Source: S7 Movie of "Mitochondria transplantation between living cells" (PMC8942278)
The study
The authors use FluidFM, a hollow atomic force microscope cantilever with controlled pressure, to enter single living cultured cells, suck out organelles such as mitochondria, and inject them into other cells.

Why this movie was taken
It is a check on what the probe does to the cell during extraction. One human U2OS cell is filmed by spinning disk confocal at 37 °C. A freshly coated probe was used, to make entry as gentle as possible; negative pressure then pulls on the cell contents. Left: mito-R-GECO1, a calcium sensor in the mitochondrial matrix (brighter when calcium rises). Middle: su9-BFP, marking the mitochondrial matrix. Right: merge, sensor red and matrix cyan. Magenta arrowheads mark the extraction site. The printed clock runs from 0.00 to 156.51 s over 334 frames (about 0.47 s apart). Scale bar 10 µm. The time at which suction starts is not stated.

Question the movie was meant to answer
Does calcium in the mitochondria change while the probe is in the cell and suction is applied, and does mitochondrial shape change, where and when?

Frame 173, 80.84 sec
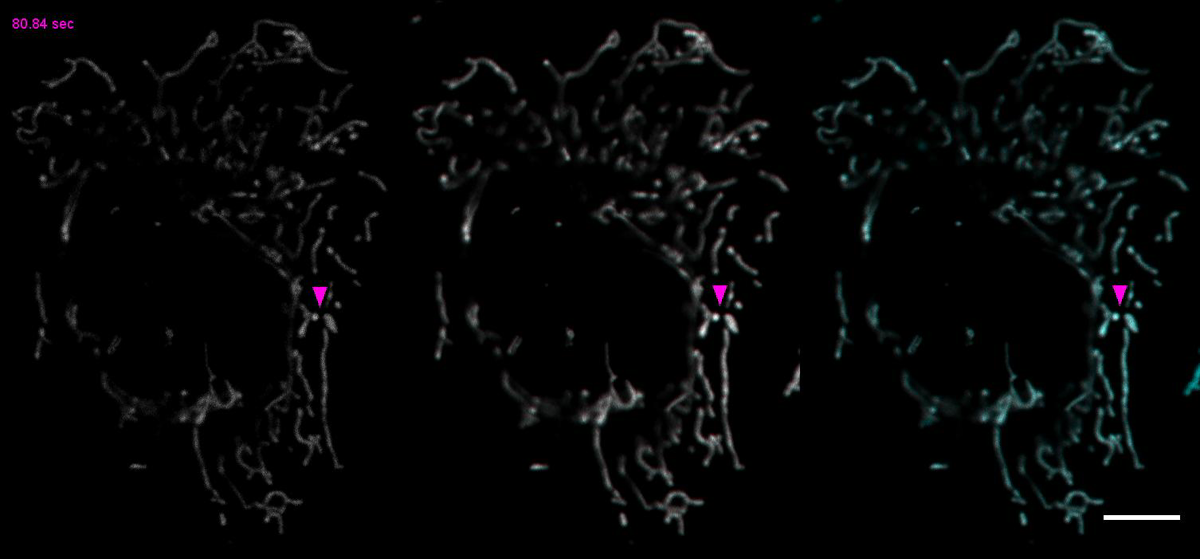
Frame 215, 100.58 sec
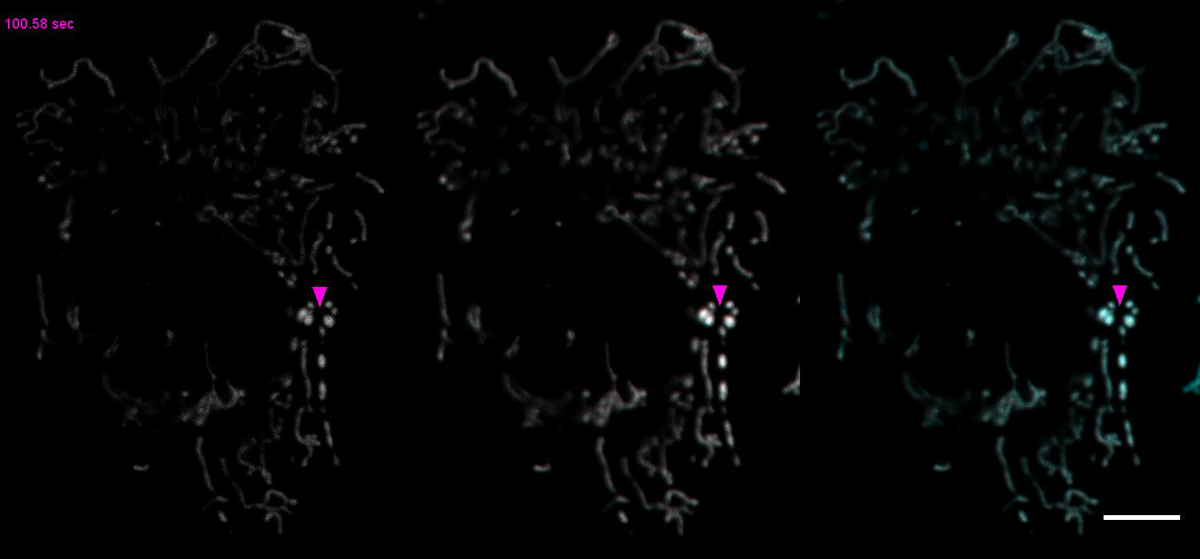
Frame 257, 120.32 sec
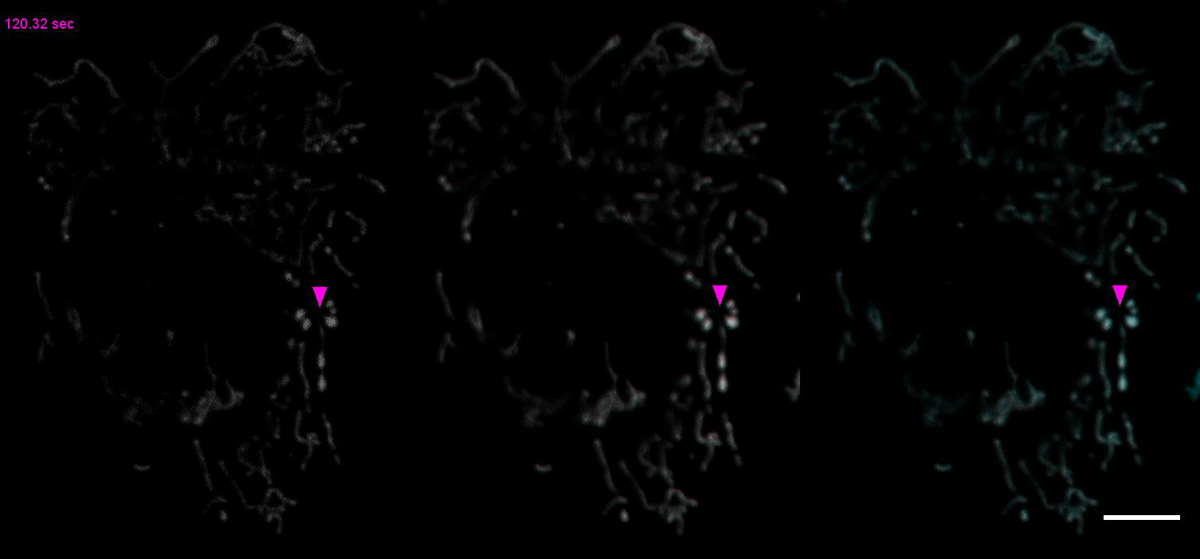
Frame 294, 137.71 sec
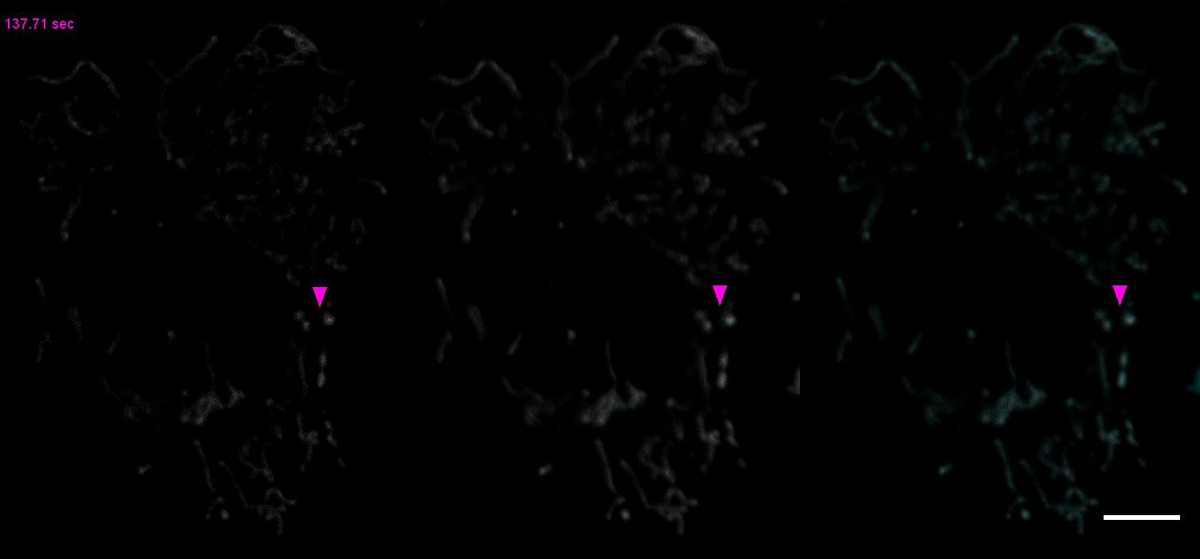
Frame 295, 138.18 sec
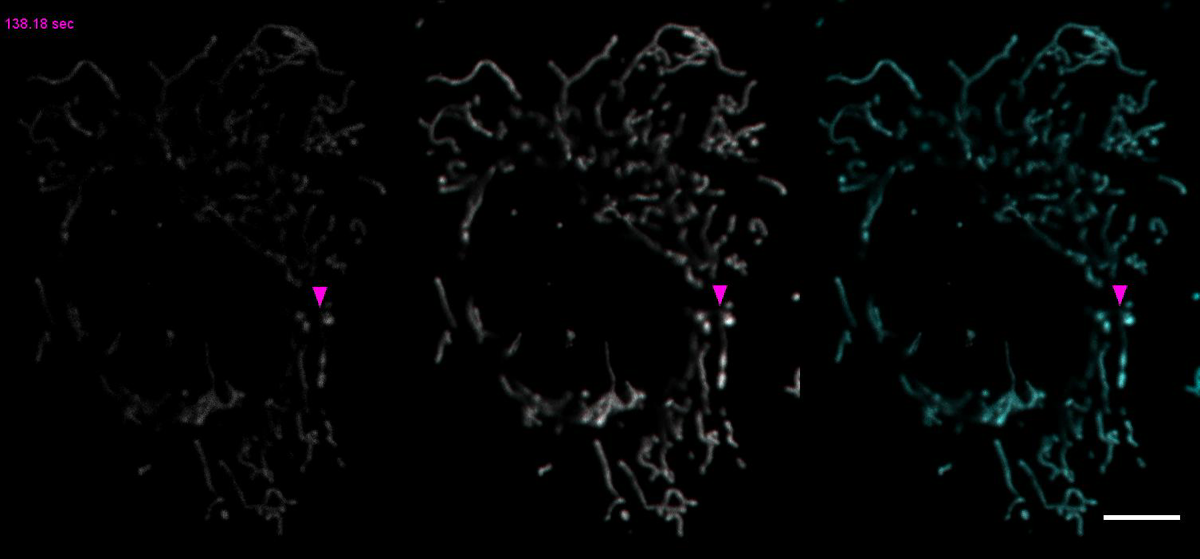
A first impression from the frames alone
Damage follows the individual tubule, not distance from the probe. Seen: rods and a forked tubule a few micrometres above the site keep smooth outlines while the outer tubule beads far down its shaft. Inference: a spreading chemical signal (calcium, ROS, depolarised cytosol) or cytoplasmic flow should affect neighbours by distance, so the signal is probably mechanical or electrical and confined to one continuous organelle, with direct capture at the site required. A depolarisation or permeability change running along one connected matrix would also be tubule-specific, and these labels cannot exclude it.

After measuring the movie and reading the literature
Suction beads the caught mitochondrion, sparing nearer neighbours
In three filmed cells, four mitochondrial tubes reaching a suction probe broke into beads along most of their length while eleven separate stretches beside them, some lying closer than the far beads, kept their shape, which the authors already report and attribute to pulling force.

A mitochondrion reaching a suction probe can bead over many micrometres while separate mitochondria, some closer than its far beads, keep their shape. In three scored cells this held for 4 of 4 tubules chosen as reaching the site and 0 of 11 neighbours. The choice was by eye with the outcome known. A fifth tubule, also hooked to the site, was cut early and did not pearl. Two tests of the cause, a membrane-potential dye and a direct view of attachment, cannot be run on these files.

In S7 the outer tubule beads within frames 204-220, its brightness variation rising from 0.24 at frame 150 to 0.94 at 222, while five neighbours change little. Split into 3 µm windows, all six on the outer tubule rise by 0.51-0.95, out to 18.3 µm, and all seven on neighbours stay within -0.06 to +0.09. S9 agrees: two tubules pearl in turn, and three other mitochondria, one lying between them, do not. S5 shows a touched tubule pearling both ways, but there beading also falls with straight distance (rho -0.84) and only one window is distance-matched, so it cannot settle the question. S6 agrees by eye; S4 is too crowded. S8, the same cell with its membrane disrupted, beads everywhere.

Some results go against a clean story. Round bodies stood at the S7 probe by frame 100-120. The second rod's variation depends on trimming its trace ends (0.08 to 0.24 untrimmed), and it shed or met a round body after frame 265. A dim structure about 10 µm away rounded into dots with no proven link to the site. The outer tubule's sensor-to-matrix ratio drifts upward, without a step.

The best explanation, at about 78%, is tension carried along a held organelle. Seen: selectivity by tubule, in time and place. Inferred: holding and tension. A potential or permeability change along one matrix would also follow the tubule and stays open at about 12%; reversal within about 2 s in S6C Fig weighs against it.

The authors make this argument themselves. S1 Text contrasts propagation along tubes with radial spread and concludes that pulling force, not a biochemical signal, is responsible. S6 Fig sets affected beside control mitochondria, and Fig 2E,F shows beads at the probe among smooth tubules. Only the distance-by-tubule score and one hint about early cutting remain, so interest is low.

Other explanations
(1) Depolarisation or permeability change running along one matrix: about 12%. For: equally tubule-specific. Against: reversal within about 2 s of pressure release (S6C Fig). The needed test, TMRM during suction, cannot be run on these files.
(2) Cytoplasmic flow or drag without capture: about 5%. For: S5 beading falls with distance. Against: spared C and E in S9.
(3) Spreading chemical signal (calcium, ROS): about 3%. Against: spared nearer neighbours; sensor/matrix ratio has no step (whole field 0.549 at frame 150 to 0.567 at 222). Not wholly clean: the outer tubule's ratio drifts up, 0.510 to 0.605, and to 0.654 at 280, under bleaching with display scaling. Contrast: S8 sensor rise and cell-wide rounding, round-object area 0.09 to 0.63.
(4) Phototoxic pearling: about 1%; it should not pick the tubule at the probe.
(5) Focus or display artefact: about 1%; neighbours in the same frames stay smooth.

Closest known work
Nearest: PMC8942278 (opened; source), same method, observation and conclusion; what is left is only a distance-by-tubule score in 3 cells. PMC5679753 (opened, keyword passages): AFM pressure and bacteria cause mitochondrial fission; compression rather than suction, no pearling passage found. PMC10998583 (opened, keyword passages): optogenetic tensile force drives fission; no neighbour test in passages read. PMC13627768 (opened in part): 2026 review, pearling as a tension instability, mechanism provisional. PMC11853634 (abstract only): phototoxic pearl-necklace mitochondria.

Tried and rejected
Automated roundness by distance: sees the S8 rounding but misses the visible S7 beads near the site, so its null is not counted. Fixed-path CV after frame 295 for the second and far-right rods (0.4-0.58): mixes motion with shape. Left fork trace: unusable. Calcium jump at pearling: none found. S5 as an independent test of distance: rejected, distance and tubule are confounded there. S6 was not measured.

